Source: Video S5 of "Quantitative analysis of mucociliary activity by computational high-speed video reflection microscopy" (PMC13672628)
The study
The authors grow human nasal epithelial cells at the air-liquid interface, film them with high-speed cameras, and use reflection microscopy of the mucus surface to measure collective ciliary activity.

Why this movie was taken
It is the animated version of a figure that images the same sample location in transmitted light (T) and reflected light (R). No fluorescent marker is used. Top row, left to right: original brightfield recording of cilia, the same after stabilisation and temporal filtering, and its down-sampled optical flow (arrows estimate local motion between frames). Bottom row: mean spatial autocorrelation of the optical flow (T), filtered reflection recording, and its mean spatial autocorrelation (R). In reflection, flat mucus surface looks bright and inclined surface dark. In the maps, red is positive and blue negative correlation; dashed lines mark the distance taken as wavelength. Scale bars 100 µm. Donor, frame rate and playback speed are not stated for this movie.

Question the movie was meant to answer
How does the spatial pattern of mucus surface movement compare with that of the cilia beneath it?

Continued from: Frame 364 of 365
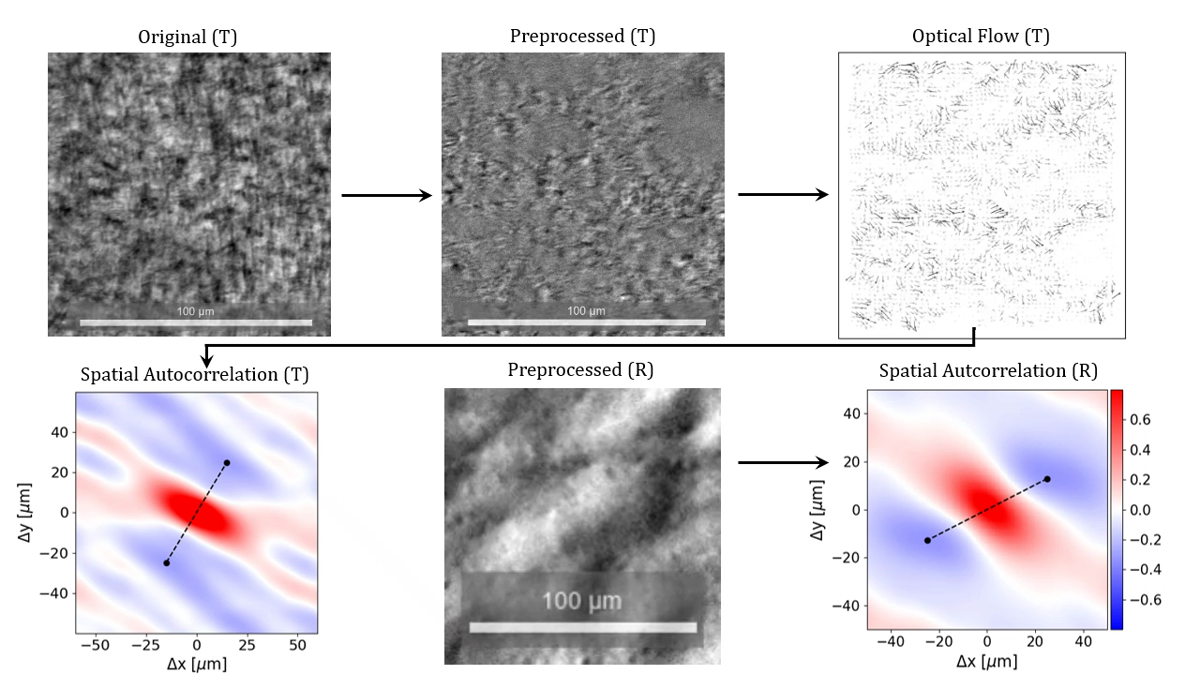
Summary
Multiciliated cells drive this human nasal epithelium. In airways generally, dynein-powered beating pushes the mucus, and fluid coupling can phase-shift neighbouring cilia into metachronal waves. Here, the ciliary pattern repeats about every 44 to 45 frames, and fast motion visits oblique strips and compact groups in turn (frames 22, 43, 88, 224). At a typical site the motion reverses half a cycle later and is then about three-quarters as fast, as expected for unequal power and recovery strokes. Fast bands shift one way in part of the field and the opposite way elsewhere, so metachronal coordination is local. One patch stays smooth and has about a sixth of the typical flow, so it lacks detectable beating.

The mucus surface above alternates between flat and steep about every 42 to 44 frames. Its ripples travel across their own ridges, most clearly through about frame 184; later, more of the relief alternates in place. At one site the swing weakens at about frames 146 to 190, then recovers.

The arrows at frames 1 to 4 and 364 are one repeated pattern at the movie's loop point, so they show no ciliary state.

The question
Partly answered. The mucus surface seems to keep the cilia's large-scale spacing: the averaged maps give about 58 µm for cilia and 56 µm for mucus. In excised mammalian tracheas, reflection microscopy likewise gave about 50 µm, with disordered waves (PMC8827335). Both patterns are elongated, and the mucus map is broader with fewer side bands, so fine ciliary detail is probably smoothed out. Orientation is not settled. The flow panel is flipped top to bottom relative to the cilia image; the cilia map keeps that image's slant, but the mucus map mirrors the mucus image. The axes therefore differ by roughly 30° as mapped but nearly 90° as the images are shown. Synchrony is not stated, so matching individual ciliary bands to mucus ripples, or their directions, is not possible here.

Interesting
1. The ciliary and mucus rhythms agree within about 5%, so both layers probably share the beat frequency. I am confident of each rhythm in movie frames, but not that both recordings play at the same speed. Simultaneous recording at a known frame rate, with cross-spectra, would test it.

2. Mucus ripples move mostly one way although the ciliary bands do not. Mucus may sum local waves into one dominant ripple, and overlap between ripples could explain the local weakening at about frames 146 to 190. The contrast in directions is measured; its cause is a guess. Phase maps of both layers, recorded together in one orientation, would separate these, and altering mucus viscosity would test the role of the mucus.

3. The smooth patch persists throughout, probably as non-ciliated cells or immobile cilia, and mucus ripples may cross such gaps. In mature bronchial cultures about 70% of the surface is ciliated (PMC7242329), so a bare patch would be unsurprising. I am sure of low detectable motion, but not of cell identity or bridging. Staining acetylated tubulin and MUC5AC after filming, with registered mucus images, would test this.

